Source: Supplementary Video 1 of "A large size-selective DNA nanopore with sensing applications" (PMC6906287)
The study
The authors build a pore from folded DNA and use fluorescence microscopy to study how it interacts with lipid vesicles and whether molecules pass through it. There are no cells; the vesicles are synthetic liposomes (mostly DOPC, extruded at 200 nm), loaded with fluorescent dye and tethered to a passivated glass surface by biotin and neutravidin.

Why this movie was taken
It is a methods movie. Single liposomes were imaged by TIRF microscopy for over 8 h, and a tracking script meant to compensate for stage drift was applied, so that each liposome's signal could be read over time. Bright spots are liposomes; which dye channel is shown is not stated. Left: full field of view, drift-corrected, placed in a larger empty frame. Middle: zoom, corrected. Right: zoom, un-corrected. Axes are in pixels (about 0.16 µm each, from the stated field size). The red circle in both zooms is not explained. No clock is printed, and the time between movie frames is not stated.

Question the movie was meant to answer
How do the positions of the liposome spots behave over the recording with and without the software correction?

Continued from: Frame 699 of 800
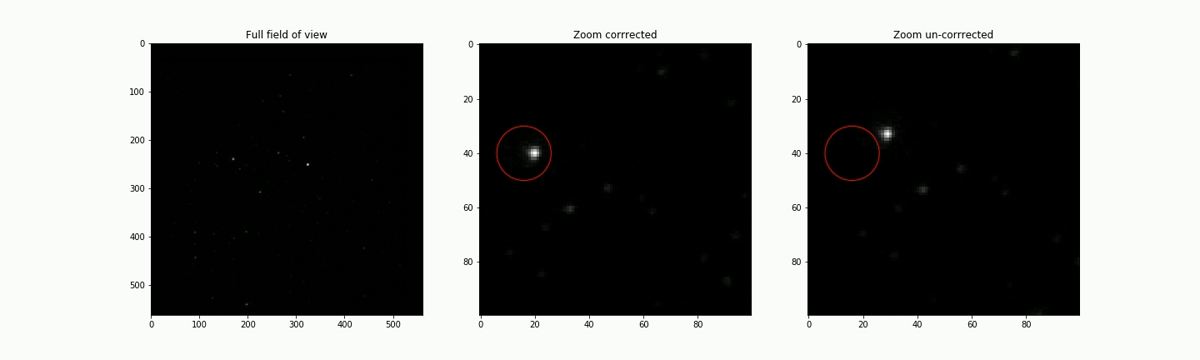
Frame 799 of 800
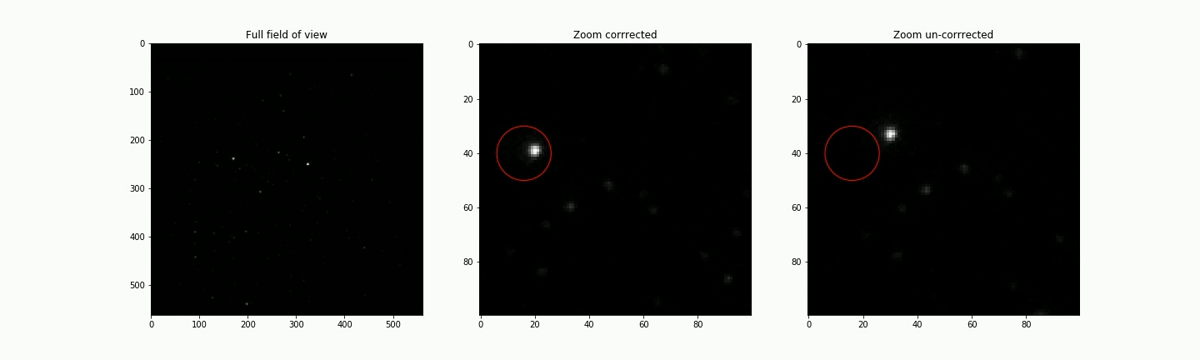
The liposomes finish the recording still tethered, although the stage is jolted early in this interval. In the un-corrected zoom, the bright liposome and its neighbours drop together by over 0.4 µm around frames 703-705 and recover by about frame 713, keeping their spacing, so the tethers held through it. Afterwards they wander sideways by about 0.15 µm each way, then move nearly 0.3 µm in the final sixth. The net shift is about 0.2 µm sideways, with almost no climb.

In the corrected zoom, the jolt shrinks to about 0.12 µm and most of the last sideways move is cancelled, but the liposomes hop up and down by about 0.15 µm when the sample does not, so the software itself adds this jitter. They end a little higher.

Overall, drift has carried the bright liposome about 2.5 µm from the circle's centre, against about 0.6 µm with correction. Although imperfect, correction keeps its light inside a window that size. No liposome vanishes here. The one almost directly below the circle has slowly sunk to about two fifths of the brightness it held up to frame 399.

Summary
Each spot is probably one DOPC liposome, a bilayer shell about 200 nm across that holds dye inside and is fixed to passivated glass by biotin-neutravidin. TIRF lights only the layer near the glass, so a tethered vesicle's signal can report its dye content over hours. No clock is printed, so times are frame numbers. The circled liposome's brightest point sits at the top of the display scale in every frame, so each frame is probably rescaled to it; other liposomes can be compared with it, but its own loss of dye could go unseen.

A burst of loss came early. Between about frames 5 and 13, seven of 24 brighter, well-separated liposomes across the full view went dark and did not return, and most survivors in the zoom dimmed by differing amounts. After that, none of the followed liposomes vanished. Many faded slowly, and one below the circle fell to about two fifths of its level after about frame 400.

The liposomes kept their mutual spacing while the whole sample drifted. It mainly climbed up to about frame 111, then moved mostly sideways, fastest around frames 300-319, and wandered more slowly afterwards. Two brief jolts, near frames 133 and 705, moved and returned everything together. No signal change can be assigned to a pore, because the movie shows neither pores nor a separate membrane label.

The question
The movie answers this clearly for the zoomed region. Without correction, the liposomes shift together, and the circled one moves about 2.5 µm. It lies well inside its circle at frame 77, near the rim at frame 225, just outside by frame 319 and fully outside by frames 399 and 799. With correction, it ends about 0.65 µm from its start and stays inside throughout. The software therefore removes roughly three quarters of the final displacement. It acts only in whole camera-pixel steps (0.16 µm), which adds jitter of about that size, and it under-corrects the sideways drift, so a residue builds up. Around frames 199-237 it applies no sideways shift at all while the sample sits on the far side of its start. Whether correction is equally good across the full field, and per hour, is only partly answered.

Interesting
1. About a third of the brighter liposomes vanished within a few frames near the start, and then the losses stopped. I am confident of the burst, but not of its cause. Rupture, detachment, fast leakage or bleaching could explain it, and the timing hints at a shared disturbance. A second dye in the membrane would help: loss of contents alone suggests leakage or bleaching of that dye, and pore-free controls at several laser doses would separate these.

2. Surviving liposomes dimmed unequally, from about a sixth to a half in the burst and then slowly, with one fading far more than its neighbours. A shared focus or display change cannot explain unequal dimming alone; confidence is high for the difference and low for its cause. Raw intensities and varied exposure would test bleaching against leakage.

3. The circled liposome far outshone its neighbours throughout. It may be a larger vesicle or a cluster, which matters because a larger volume should empty more slowly through one pore. The brightness difference is certain, its cause a guess. Membrane-to-content dye ratios and super-resolution imaging could decide.

